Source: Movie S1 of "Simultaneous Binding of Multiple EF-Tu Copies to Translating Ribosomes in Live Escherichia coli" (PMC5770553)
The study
The authors locate and track single copies of EF-Tu, the elongation factor that carries aminoacyl-tRNA to the ribosome, in living E. coli, and use position and movement to study its interaction with ribosomes.

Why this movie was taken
It shows typical raw data for the tracking. One live cell is filmed. EF-Tu is fused at its C terminus to the photoconvertible protein mEos2; in the main strain (VH1000 background) both chromosomal genes, tufA and tufB, carry the fusion. The caption names no mutation or drug, so this is presumably that strain, untreated, in rich defined medium at 30°C. A weak 405-nm laser switches on only a few molecules at a time (aim: 0 to 2 per frame); a 561-nm laser excites them until they bleach. Bright spots report switched-on mEos2. The cyan line is the cell outline from a phase-contrast image. Single panel, 2 ms per frame, 300 frames (about 0.6 s), continuous illumination, played at 3 frames/s. No scale bar or clock; one camera pixel is 160 nm at the sample, but whether the file keeps that scale is not stated.

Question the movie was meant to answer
Where in the cell do single EF-Tu molecules appear, and how do they move from frame to frame?

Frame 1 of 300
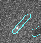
This rod-shaped E. coli cell makes protein with tens of thousands of ribosomes, supplied by an even larger pool of EF-Tu, one of the most abundant bacterial proteins. EF-Tu bound to GTP carries an aminoacyl-tRNA to the ribosome as a ternary complex. When the codon and anticodon match, EF-Tu hydrolyses GTP, releases the tRNA and leaves, and EF-Ts then reloads it with GTP. In a growing cell these visits should last milliseconds, because ribosomes add about 20 amino acids per second. In other work, translating ribosomes are enriched at the poles and between the nucleoid lobes, while free tRNA is not excluded from the DNA region (PMC5461404, PMC5314786). The experiment uses movement to separate the two states. EF-Tu on a ribosome should barely move between 2-ms frames, whereas a free ternary complex should typically travel 0.15 to 0.2 µm, judging from the factor EF-P imaged the same way (PMC5461404). Localisation error of about 60 nm makes even a bound copy appear to step by about 0.1 µm, so a single step separates the states poorly.

Now one EF-Tu–mEos2 stands out, inside the cell about a quarter of its length from one pole. The rest of the EF-Tu is presumably present but unconverted, so the dark cytoplasm does not mean it is empty. The spot is compact, so the molecule did not travel far during the exposure, which would fit ribosome binding, but one frame cannot exclude a freely diffusing copy. The neighbouring cell, only partly outlined, shows no clear molecule.

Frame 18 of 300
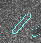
The EF-Tu copy seen in the first frame can be followed through eight successive frames, about 16 ms, the kind of track this experiment is after. It stays in the same stretch of cytoplasm, spanning only about 0.25 µm along the cell, but it is not fixed to one point. It takes steps of up to about 0.2 µm, 0.15 µm on average, and moves from near the long axis out to the side and part of the way back. Steps this long are more than expected for a copy held throughout on a slow-moving ribosome. They fit a diffusing EF-Tu, and staying so close to its start is possible by chance or through brief ribosome visits, so the earlier hint of binding weakens.

In the last of these frames a second EF-Tu lights up for one frame against the side, about a fifth of the length from the other pole. It is too far away to be the same molecule. Both signals are then lost, most likely because mEos2 bleached or entered a dark state, since a cell this thin leaves little room to drift out of focus. After about 16 ms with no clear molecule, another copy shines for one frame about a third of the way from the first pole, on the opposite side. No molecule is clear now, but the unseen EF-Tu presumably keeps working.

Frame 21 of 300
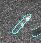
Two EF-Tu copies are now visible in different parts of the same cytoplasm. After at least two frames with no clear signal, one EF-Tu–mEos2 lights up near a pole, and 2 ms later it is still there, shifted by only a small fraction of the cell width. So short a step, close to what localisation error alone could give, fits a copy held on a ribosome, and the pole is where translating ribosomes are enriched in other work. A single step cannot settle it, because a free ternary complex sometimes makes a short step by chance.

The second copy appears near mid-cell, against the side, while the polar one is still shining, so it is a separate molecule. Its signal is fainter and drawn out, probably because it moved during the exposure or switched on partway through. Either copy could be newly converted by the 405-nm light, or could be an mEos2 returning from a dark state.

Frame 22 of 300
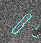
Neither switched-on EF-Tu copy can be followed any longer: within 2 ms both the polar and the mid-cell signals fall to about the level of the surrounding noise. The likeliest cause is in the mEos2 tag, which bleached or entered a dark state under the 561-nm light. Each EF-Tu presumably remains in the cytoplasm, so this loss does not mark its release from a ribosome. The fainter mid-cell copy might instead still be emitting, spread below detection by fast diffusion, but that is harder to argue for the bright polar one.

Losing both together is probably coincidence between independent fluorophores. A single copy crossing about a third of the cell within one exposure would be improbably fast for a ternary complex.

The polar copy therefore leaves one short step, and its possible ribosome binding stays unresolved. Its visible life was comparable to a millisecond-scale ribosome visit, so bleaching can hide when a visit ends.

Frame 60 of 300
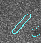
Single EF-Tu copies keep lighting up along the cell over these 76 ms, each clearly for only one 2-ms frame, so none yields a step between successive frames. The first appears 2 ms into the interval, close to where the polar copy was lost. It lies only about 0.13 µm from that copy's last position, so it is probably the same EF-Tu with mEos2 back from a dark state, which supports blinking over release as the cause of the loss. A molecule that has moved so little in 4 ms may be on a ribosome, though a free complex sometimes ends up as near.

Next a copy lights up at mid-cell against one side, about 12 ms after the earlier pair was lost. Another follows 8 ms later less than 0.2 µm away, either the same molecule blinking or a new one. Mid-cell is where a gap between nucleoid lobes, rich in ribosomes, would lie if this cell's DNA has segregated, but the DNA is not labelled. A further copy appears close to the polar one's pole. Later a strong one shines about a quarter of the length from the opposite pole, against the side, and a weaker, more spread signal follows beyond mid-cell.

No clear molecule remains now. Translation presumably continues unseen: at known elongation rates, each active ribosome would add one or two amino acids in these 76 ms.

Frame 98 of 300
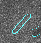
One EF-Tu copy now gives the best candidate so far for ribosome binding. About 56 ms into the interval it lights up a fifth of the length from one pole, against the side, and can be followed for four successive frames. After a first step of about 0.1 µm it moves by only 0.03 to 0.06 µm, no more than localisation error would produce. A free ternary complex would rarely stay so still for three steps. The copy dims in its fourth frame and is then lost, so bleaching or blinking of mEos2, not necessarily release, ended the track at about 8 ms.

Before this, several EF-Tu signals appeared in the other half of the cell. Weak, spread ones come in two pairs of frames early in the interval, some spanning much of the cell width, as expected if free complexes spread their photons by moving within the exposure, or if two copies overlap. A strong one then shines about a third of the length from the other pole, and faint signals remain near it for two more frames. The strong signal also extends toward that pole, so two copies may be shining together.

Single weak signals near the far pole follow before and during the still copy's track, and again just before the current frame. Together with the earlier copies, these show EF-Tu reaching much of the cell's length, as a supplier of ribosomes throughout the cytoplasm should. No molecule is detectable now.

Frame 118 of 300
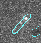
At least two EF-Tu copies are now shining, and they may be in different states. Early in the interval a different copy lit up at the shoulder of a pole, against the side, and was still there 2 ms later after a step of about 0.1 µm. That fits a ribosome-bound copy where translating ribosomes are enriched in other work, but one short step also fits a free complex. After a further 24 ms without a clear molecule, a weak signal appears for one frame in the opposite pole.

A weak, patchy haze then spreads around mid-cell across most of the cell width. It fades over the next two frames, and about 6 ms after it appeared a faint signal shows less than 0.2 µm away. If this is one molecule, the haze fits a free ternary complex spreading its few photons as it diffuses within the 2-ms exposure, and staying nearby is possible when diffusion has no preferred direction. Such breadth is large for one complex, though, so two dim copies, or noise adding to one, could also explain it.

The other copy now visible is bright and compact, about a fifth of the cell length from one pole. It is probably a separate molecule: reaching there from mid-cell in 6 ms would take a jump well over the cell width, improbably far for a ternary complex. Its tight spot suggests slow movement, making it a candidate for ribosome binding, which only its next steps can test.

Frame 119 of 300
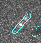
Two EF-Tu copies remain visible 2 ms later, and the one nearer the pole now has a following step, which supports slow movement. It shifts by only about 0.1 µm, close to what localisation error could give, as expected for a copy held on a ribosome. Its signal drops by roughly a quarter to a third, perhaps because mEos2 blinked or bleached partway through the exposure, or simply from photon noise. The dimming therefore does not show release, and one short step could still belong to a free complex.

Around mid-cell, the faint signal is replaced by a bright one about 0.32 µm away, nearly half the cell width. If this is the same EF-Tu, the step is far too long for a bound copy and fits a fast-moving ternary complex, though it is long even for one. It may be brighter because its photons are less spread. A newly converted molecule is equally possible. The polar copy is unlikely to have moved there: that would require a jump of nearly two cell widths, and a signal remains at its old place.

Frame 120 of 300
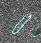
The EF-Tu that was the candidate for ribosome binding leaves nothing above noise within 2 ms, while a signal appears at the shoulder of the nearer pole. Bleaching or blinking of its mEos2 is the likeliest reason for the loss, so its slow state again rests on one short step.

The new signal lies about a full cell width (0.7 µm) away. Release followed by diffusion could link the two, but a ternary complex would usually cover only about a quarter of the width in 2 ms. A newly converted or recovered copy is therefore more likely.

The mid-cell copy has dimmed sharply but may not be lost. A weak signal remains against the side, about 0.26 µm from its last position, within reach of a freely diffusing complex. A spot this weak would seldom appear there by noise, so it is probably this EF-Tu, caught as its mEos2 was partly dark or as it spread its photons by moving. Another fleck, farther toward the other pole, is no stronger than flecks outside the cell.

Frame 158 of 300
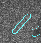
One EF-Tu copy stays almost still at mid-cell for five successive frames, about 10 ms, the strongest candidate for ribosome binding in the movie so far. It sits against the side and takes steps of only about 0.06 µm on average, within localisation error, whereas a free ternary complex would rarely take four such short steps in a row. A millisecond-scale ribosome visit would look like this. Attachment to some other slow structure at the cell edge would too. It is lost about 8 ms before the current frame, most likely because mEos2 bleached or blinked.

Other copies are active earlier. The faint mid-cell EF-Tu brightens again and barely shifts for two frames, joined in the second by another, broader signal beside it. The signal at the pole shoulder flickers on in three of the next six frames, all within about a quarter of a micrometre over 12 ms. If this is one blinking molecule, a ribosome visit or confinement by the pole could hold it there. Further single signals appear between mid-cell and the other pole.

A strong copy then shines for two frames two-thirds of the way along the cell, on the side. Next, a signal near the opposite pole blinks on and off over about 16 ms. It makes one step of about 0.33 µm, then short steps of about 0.1 µm, and then appears about 0.3 to 0.4 µm nearer the pole. If it is one EF-Tu, it both diffuses and pauses; if several, nothing links the positions. No molecule is clear now.

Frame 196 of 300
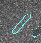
EF-Tu copies can be followed over several frames here, some nearly still and some clearly moving. After about 28 ms with no clear molecule, two light up together on opposite sides of the same end of the cell. One is lost at once; the other is followed for three frames at the side with steps of about 0.1 µm, which fits ribosome binding. A few milliseconds later and a little nearer mid-cell, a copy on the same side is seen in four successive frames. Its steps grow from 0.1 to 0.2 µm up to nearly 0.4 µm, as a diffusing EF-Tu would move, unless the last position belongs to another molecule.

About 48 ms into the interval a strong signal lights up roughly a third of the length from that pole, on the other side, reaching from just outside the outline to about mid-width. It dims but stays in place for two more frames, moving by only 0.03 to 0.06 µm. So still a position favours a held copy, perhaps with a second one overlapping it in the first frame. Near the opposite end, a further copy at the side lasts two frames and shifts by about 0.07 µm.

Several of these slow copies lie along the edge, where slowly diffusing tRNA also concentrates in other work (PMC5314786), as expected around a nucleoid. The edge position does not show membrane attachment, because blur and outline error are a sizeable part of this cell's width. No molecule is clear now.

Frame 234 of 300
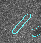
One EF-Tu copy lights up about 6 ms into this interval, nearly two-fifths of the cell length from one pole, and probably crosses part of the cell while it is followed. It is first seen as a weak, broad signal toward one side. Over the next two frames it is strong and compact and steps by about 0.2 to 0.3 µm, then 0.15 µm, past the long axis. Moving well over a third of a micrometre in 4 ms fits a freely diffusing EF-Tu better than one held on a ribosome, and the early breadth fits movement within the exposure. A newly converted molecule taking over after the first frame is also possible.

The path across the axis could lead through or beside a nucleoid lobe, which free tRNA can enter according to other work (PMC5314786). This is a guess: the DNA is unlabelled, and a projected image cannot tell whether EF-Tu is within the DNA or in the ribosome-rich cytoplasm above or below it. Two weaker signals appear toward the other pole in the same two frames, far enough apart that they may be different molecules.

All are lost 2 ms after the last strong position, most likely because mEos2 bleached or blinked. A weak signal shows once more near the first site about 24 ms later. After that no clear molecule appears for 40 ms, which reflects sparse photoconversion rather than reduced EF-Tu activity.

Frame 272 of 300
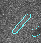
EF-Tu shows only a few times over these 76 ms, and just one copy gives a step. After a long stretch with no clear molecule, a fairly broad signal appears about 26 ms into the interval, a third of the length from one pole and near the long axis. It is still there 2 ms later, sharper and shifted by only about 0.04 µm. So short a step fits a copy on a ribosome, although the breadth of the first signal suggests some movement within that exposure, or an overlapping second copy. By the next frame it is gone, most likely because mEos2 bleached or blinked. One step leaves its state open.

About 18 ms later another signal appears close by, nearer mid-cell and toward the side, and a weaker one follows after 6 ms about 0.2 µm away. They could come from one EF-Tu blinking while it stays in the region, or from newly converted molecules.

No clear molecule remains now. With so few molecules switched on at once, dark gaps are expected, and they say nothing about whether EF-Tu is delivering aminoacyl-tRNA.

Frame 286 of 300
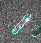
Three EF-Tu copies now shine at once, after several shorter appearances along the cell. Soon after the last frame, a strong, compact signal appeared near the long axis, about two-fifths of the length from one pole, with a weaker one toward the other pole. Both were gone 2 ms later, most likely because mEos2 bleached or blinked. A few milliseconds on, a copy at the side about a third of the way from the first pole held its place for two frames, and another flashed once at mid-cell.

The strong copy toward the other pole had already lit up 2 ms ago and has moved by only about 0.1 µm since. That fits ribosome binding or a short step by a free complex. It has also broadened, which suggests movement within this exposure or a second copy beside it.

The compact signal near the long axis lies about a quarter of a cell width from the first site of 24 ms earlier, and the strong one close to the second. This repeat does not show that EF-Tu is retained there: with so many copies lighting up along one small cell, some returns to within 0.2 µm are expected by chance, and other molecules shone in between. A third EF-Tu is also visible inside the first pole, weaker but clearly above noise.

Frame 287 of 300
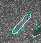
Every EF-Tu copy in this cell goes dark within 2 ms, so none yields a further step. At all three sites, the compact one near the long axis, the strong, broad one toward one pole and the weaker one in the other pole, the signal is down to the level of the noise. mEos2 probably bleached or blinked off while EF-Tu itself stayed in the cytoplasm, so the loss says nothing about release from a ribosome. Fast diffusion might hide a dim copy, but would hardly erase signals this strong.

Joint losses like this have now recurred. If each mEos2 usually stays bright for only a frame or two, independent molecules will often vanish together, so no shared event in the cell is needed. The fleck just outside the pole is no stronger than others in the background.

The strong copy therefore leaves one short step, and ribosome binding by the compact copy remains untested. Such brief tracks are why step statistics must be pooled over many molecules.

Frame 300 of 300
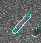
One last EF-Tu copy lights up strongly about a quarter of the cell length from one pole, and is lost again before the final frame. The cell was dark 2 ms before and 2 ms after, so this bright period filled a single frame, which supports bleaching or blinking of mEos2 as the usual end of a track. The signal is broad and uneven, centred near the long axis and reaching across much of the cell's width, so one ternary complex may have moved within the exposure, or two copies overlapped. A weaker, spread signal had appeared 8 ms earlier about 0.2 µm away, perhaps the same EF-Tu before a dark spell. At the start of the interval, a barely detectable signal near the other pole may be the weak copy last seen there, blinking back on.

Over the 0.6 s, each active ribosome would have added only about ten amino acids, at known rates. EF-Tu appeared near the poles, along the sides and around mid-cell. Its short tracks suggest both nearly still copies, followed for up to five frames, and moving ones, including the eight-frame track at the start. This cell alone cannot show what fraction was on ribosomes.

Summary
EF-Tu bound to GTP carries aminoacyl-tRNA to ribosomes, leaves after GTP hydrolysis, and is recharged by EF-Ts. Over about 0.6 s, single EF-Tu–mEos2 molecules lit up about a hundred times, in just under a third of the frames, while most of the pool presumably worked unseen. From 0 to 14 ms, one copy was followed through eight frames, stepping about 0.15 µm at a time within the same region. At 38–40 ms a polar copy barely moved while a second appeared at mid-cell; both were lost at 42 ms. Two copies stayed nearly still for several frames, one near a pole at 176–182 ms and one at mid-cell at 296–304 ms. Others clearly moved, including one crossing the long axis at 398–402 ms. No clear molecule appeared from about 428 to 492 ms, and a copy that hardly moved followed at 494–496 ms. Three copies shone together at 570 ms, and a last one at 594 ms. About two thirds of the appearances lasted a single frame, most likely because mEos2 bleached or blinked. Each active ribosome would have added only about ten amino acids, at known rates.

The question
The movie answers partly. EF-Tu appears throughout the cell's length: a quarter of the way from one pole (frame 1), at mid-cell (frames 21, 119 and 149–153), at a pole shoulder (frames 99–100 and 120) and near the long axis (frame 286). Without labelled DNA or ribosomes, these positions cannot be assigned to nucleoid or polysomes. Movement differs between copies. Those in frames 89–92, 149–153 and 183–185 stepped by about 0.05 to 0.07 µm on average, as expected for ribosome-bound EF-Tu. Those in frames 1–8, 118–119 at mid-cell and 200–202 took longer steps, 0.15 to 0.3 µm on average, which fit free diffusion if each run is one molecule. A free complex should cover only about 0.15 to 0.2 µm in 2 ms, not far above the roughly 0.1 µm that localisation error gives a bound copy (PMC5461404). Single steps therefore cannot classify a molecule, and bound and free fractions cannot be estimated from this cell.

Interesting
1. The five-frame copy at mid-cell (frames 149–153) may be one ribosome visit seen almost whole, and the copy in frames 1–8 may alternate between moving and pausing. Confidence is moderate that the first was held and low that a ribosome held it, since it is the stillest among many short tracks and its start and end could be set by mEos2. A brighter, longer-lived dye, with rifampicin to deplete mRNA, would test this. By contrast, the return of EF-Tu to two sites 24 ms apart (frames 274 and 286) is no more than chance predicts for so many appearances.

2. Most of the slowest copies lay against the cell's side. They may be on ribosomes crowded around the nucleoid, as reported for slowly diffusing tRNA (PMC5314786), or near the membrane or MreB, which EF-Tu binds in other work (PMC4109008). Confidence is low, since blur and outline error are large for this width and projection also brings molecules to the edge. Three-dimensional localisation with DNA and membrane labels, compared with freely diffusing mEos2, would help.

3. Some signals were strong and broad (frames 286 and 298). These could be complexes switching between moving and pausing within 2 ms, or two nearby copies. Confidence is low to moderate. Shorter stroboscopic exposures would separate these, and kirromycin, which traps EF-Tu on ribosomes, should make more spots compact and still if pausing means binding.

